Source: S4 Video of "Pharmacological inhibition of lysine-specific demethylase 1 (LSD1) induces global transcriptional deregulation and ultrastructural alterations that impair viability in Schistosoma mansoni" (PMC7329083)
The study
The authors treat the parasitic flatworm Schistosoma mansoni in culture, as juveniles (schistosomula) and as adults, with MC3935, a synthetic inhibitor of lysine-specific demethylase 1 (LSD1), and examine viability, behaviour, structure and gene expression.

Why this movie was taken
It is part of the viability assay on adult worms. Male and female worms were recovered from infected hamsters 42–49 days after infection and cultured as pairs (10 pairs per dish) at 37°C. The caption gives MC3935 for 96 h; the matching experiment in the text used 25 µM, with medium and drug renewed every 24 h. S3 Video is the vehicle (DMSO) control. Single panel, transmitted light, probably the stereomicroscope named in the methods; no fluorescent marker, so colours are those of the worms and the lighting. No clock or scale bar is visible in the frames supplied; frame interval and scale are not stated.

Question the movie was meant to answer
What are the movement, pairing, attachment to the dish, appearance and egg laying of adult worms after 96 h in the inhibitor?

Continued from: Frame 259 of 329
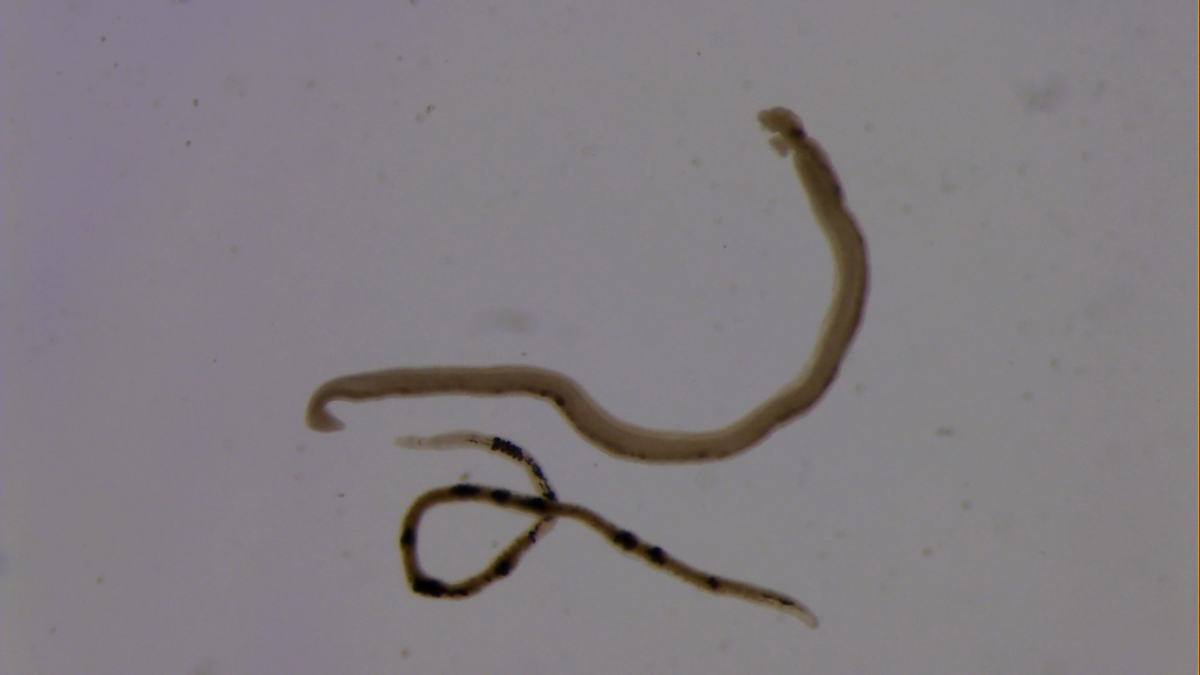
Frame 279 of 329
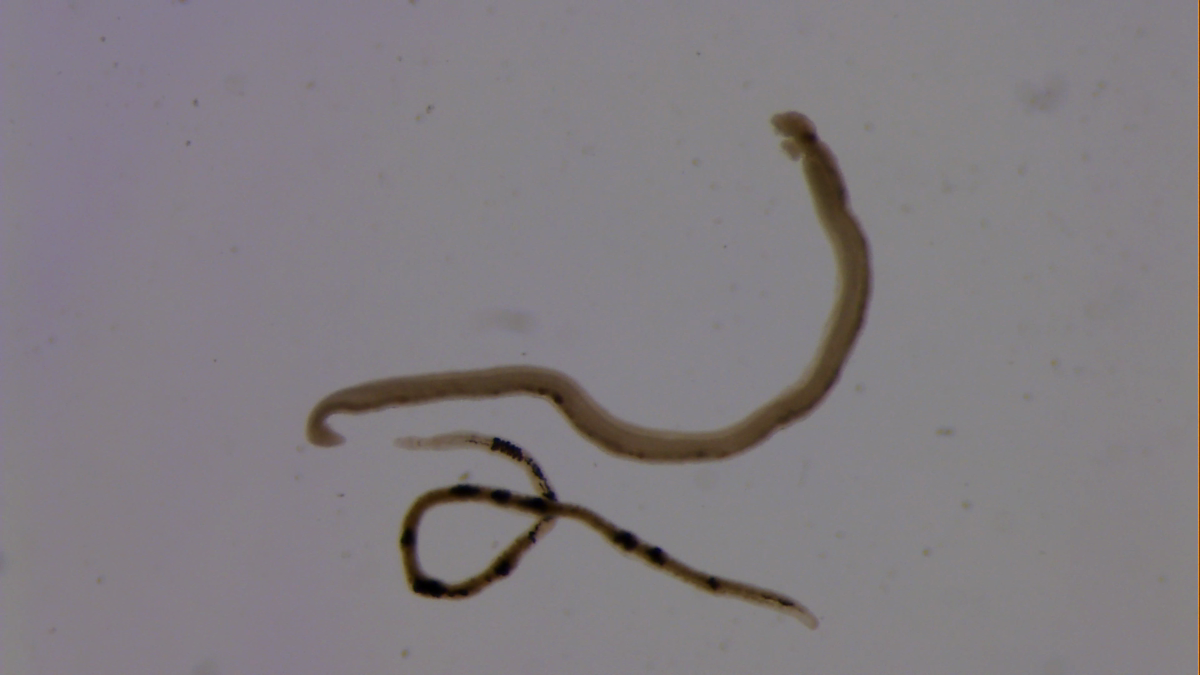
The male starts a fifth opening, tipping his hind body toward the female again, so fibres on her side of the trunk are probably contracting after their last release. The hind trunk barely moves at first, then tips toward her faster and faster, pivoting at the same junction with the mid-body while his tail hook is carried along little changed. A fifth tilt at one site, on the same slow rhythm, makes a repeating, living muscle cycle the best reading.

His head creeps outward at first, then swings faster as the tilt speeds up, by somewhat more than half a sucker's width in all. It also draws back slightly as the forebody shortens a little. Outward head with tilt toward the female has now marked every opening, with a similar onset at both ends. That supports coordination along the body, but cannot separate nerve signals from mechanical coupling.

His tail comes level with her pale end without contact. His suckers show no grip. She shows no contraction, her gut pigment is fixed, and no eggs are evident.

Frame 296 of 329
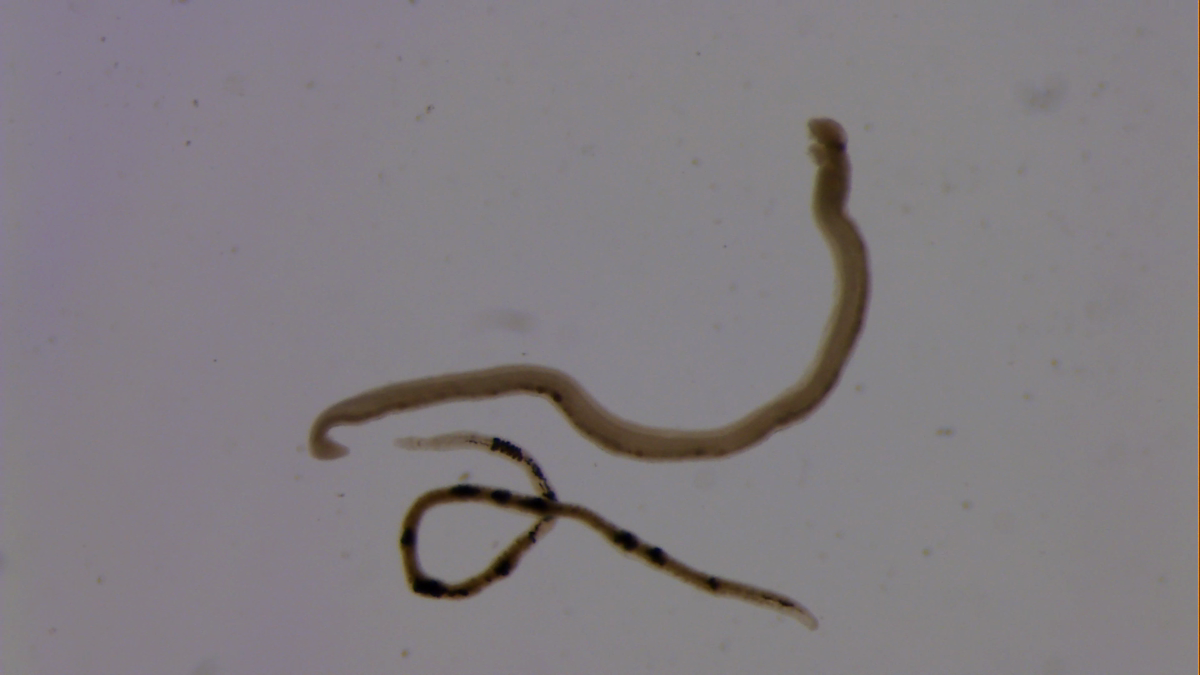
The male now contracts his forebody in his strongest muscle action so far, added to his fifth opening. His head swings outward slowly, speeds up sharply, then slows, travelling nearly two sucker widths. The region just behind his suckers becomes about a quarter shorter, darkens and kinks outward where it joins the trunk. Simple relaxation would not produce a shorter forebody or a new outward bend. Longitudinal fibres are probably contracting there, more strongly on the outer side, which is dorsal because his suckers face inward. Some of the darkening and apparent shortening could come from a slight roll of the forebody, which would also explain why his suckers look more closely bunched.

His hind trunk continues the tilt that accompanies each opening, carrying his tail just past the level of the female's pale end without contact. That tilt stays slow and steady while the head surges, so rigid mechanical coupling cannot account for the surge. The forebody can probably be driven partly on its own, within a rhythm shared by both ends.

The stronger contraction still produces no travelling wave, locomotion or grip. The female shows no contraction, her gut pigment stays in place, and no eggs are evident.

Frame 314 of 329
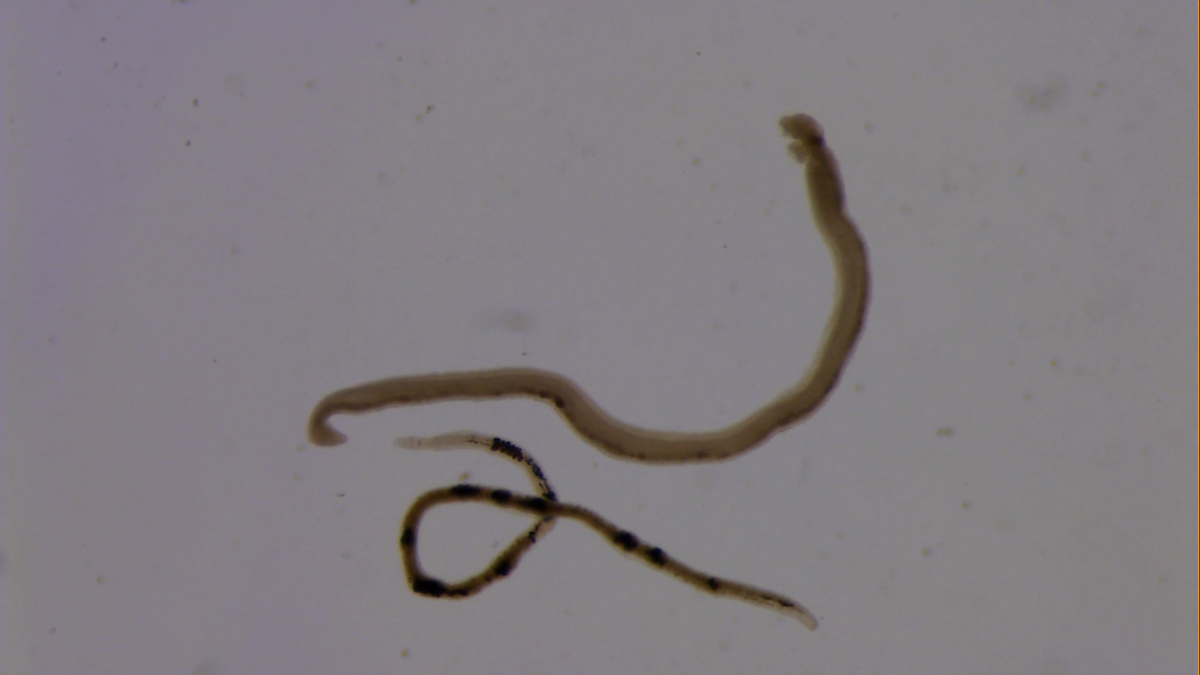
The male's forebody relaxes out of its strong contraction and lengthens again. His head holds nearly still at its outer limit, then swings inward by about one and a half sucker widths, slowing toward the end. The region behind his suckers becomes longer and slimmer, and its outward kink softens. Longitudinal fibres there are probably releasing, perhaps helped by circular fibres squeezing the forebody longer. His suckers also separate and show more clearly in profile, so part of this could be a slight roll being undone. Reversible shortening and lengthening suggests that this muscle still works.

His hind trunk ends its fifth tilt and lifts gradually away from the female as the bend at the same junction opens. Inward head with lifting hind trunk has marked each closing, which again fits coordination of the two ends.

His suckers swing free without gripping, and he neither travels nor approaches. She shows no contraction, her loop and gut pigment are fixed, and no eggs are evident.

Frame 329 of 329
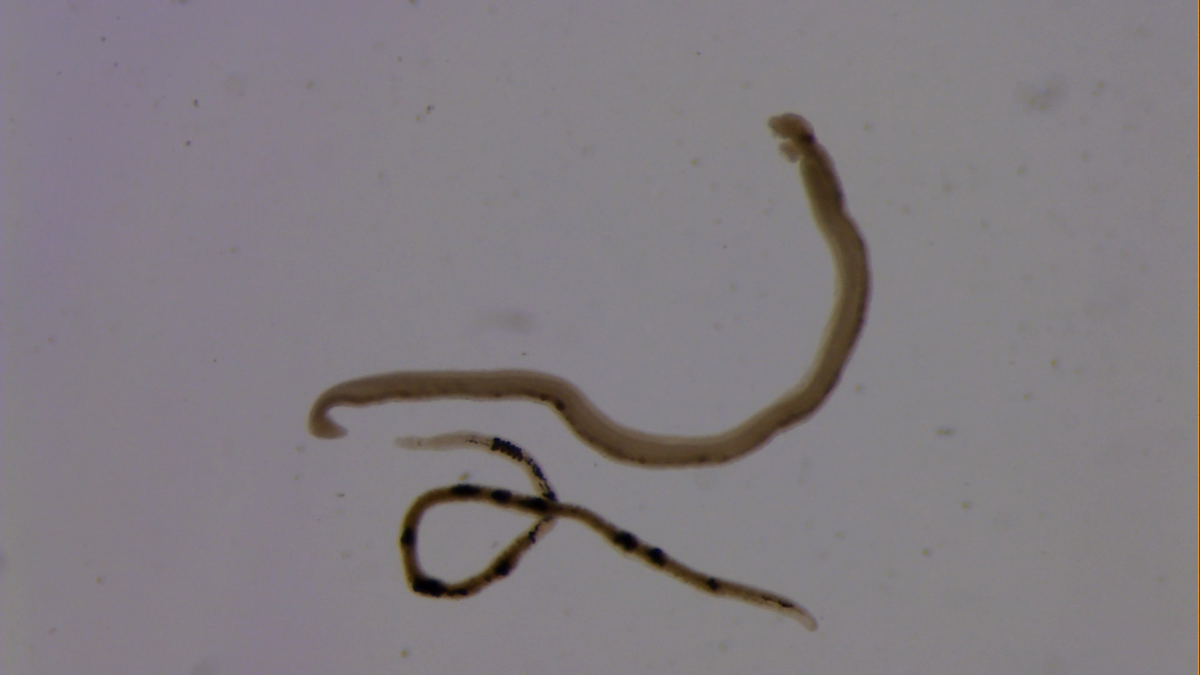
The male's forebody is finishing the relaxation that followed its strong contraction. His head swings inward by less than a sucker's width, mostly early, then nearly rests, as longitudinal fibres on the outer side of the forebody probably lose their remaining tension. His hind trunk also keeps lifting away from the female and then nearly stops, completing his fifth closing, with inward head and lifting tail paired as before. His mid-trunk slides a little farther sideways, making about two-thirds of his width since the start. Most of that came while his ends were closing, so his own bending probably nudges a body that nothing holds.

By the end, the male is alive, with contractile muscle and a slow rhythm shared by both ends, but he has produced only weak bends, with no travelling wave, locomotion or effective sucker grip. The female has made no visible contraction, and her gut pigment stays in its clumps. Her loop has held while both free ends have crept gradually by at most about half her width, which looks passive. She is paralysed, quiescent or dead, which the movie cannot separate. The worms stay unpaired, and no eggs are evident. Sustained LSD1 inhibition could cause this by disturbing gene expression needed by muscle, nerve or tegument, but the movie shows only the outcome in one pair. Attributing it to the drug requires the DMSO control.

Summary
Adult schistosomes move with longitudinal and circular body-wall muscle and anchor with suckers. The male's muscular canal normally holds the female, and contact with him sustains her reproductive organs (PMC6505934). At frame 1 this pair is already apart. The male then repeats one slow, weak movement: his long curve opens, head outward and hind trunk toward the female, and closes again. He opens five times (limits near 13, 86, 158, 225 and 296), about every 70 frames, with head and tail nearly in step. Near 296–300 a stronger contraction shortens his forebody by about a quarter and swings his head outward; it relaxes by 314–329.

His mid-trunk slides sideways by about two-thirds of his width. Nearly all of this comes in steps while he closes, so his own bending probably shifts an unanchored body, with settling possibly adding to it. The female's loop holds, while both free ends creep slightly the same way, by at most about half her width. That looks passive, perhaps medium stirred by the male or slow settling.

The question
The movie answers partly. Movement is clearly poor: the male flexes weakly and rhythmically at his ends without a travelling wave or locomotion, and the female shows no contraction. In the DMSO movie (S3) the pairs in view stay coupled and coil and uncoil strongly; the area the worms cover changes about ten times as much from frame to frame, if both movies share a frame interval. Here the worms are unpaired throughout, although when they separated is not shown. Attachment appears absent in the male: his suckers stay in profile and his trunk slides. It is uncertain in the female. Both bodies look intact, but fine tegument damage would not resolve. No egg-like bodies are evident here, while a few egg-sized, tapered bodies, probably eggs, lie near the DMSO pairs; one field cannot measure laying over 96 h. The contrast fits a later account that MC3935 damages tegument, impairs egg production and kills worms within 96 h, with LSD1 knockdown giving similar effects (PMC12340956). Still, one treated pair cannot establish how general the effect is, and this male is not dead.

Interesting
The male keeps a regular rhythm at low amplitude, with both ends in step. Nerve or muscle pacemaking may outlast the drive needed for strong coiling. A slow current is less likely, because the nearby female shows no matching swing. Confidence is high for the rhythm and low for its source. Track body curvature in many treated and control males, then add serotonin, which boosts schistosome muscle contraction and movement (PMC3894222): recovery of strong waves would suggest that the muscle remains capable.

The forebody surge near 296 grows out of an ordinary opening while the hind trunk keeps its steady pace. Local control of the forebody may therefore be partly separate within the shared rhythm. Confidence is moderate, since it happened once. Record for longer and ask whether surges always start at the same phase.

The male keeps reversible bending while the female shows none. Females may be more sensitive, or may fail once they lose male support. Confidence is low with one pair. Score both sexes over time, cultured paired and single, with drug and DMSO, adding an ATP or dye-exclusion viability test.

The female's gut pigment, probably hemozoin, stays in separate clumps with no visible shuffling. Her gut muscle may have stopped, or an unfed gut may simply be quiet. Confidence is high that no shuffling was seen and low about why. Feed red cells to treated and control females, then film gut transit and regurgitation for longer.

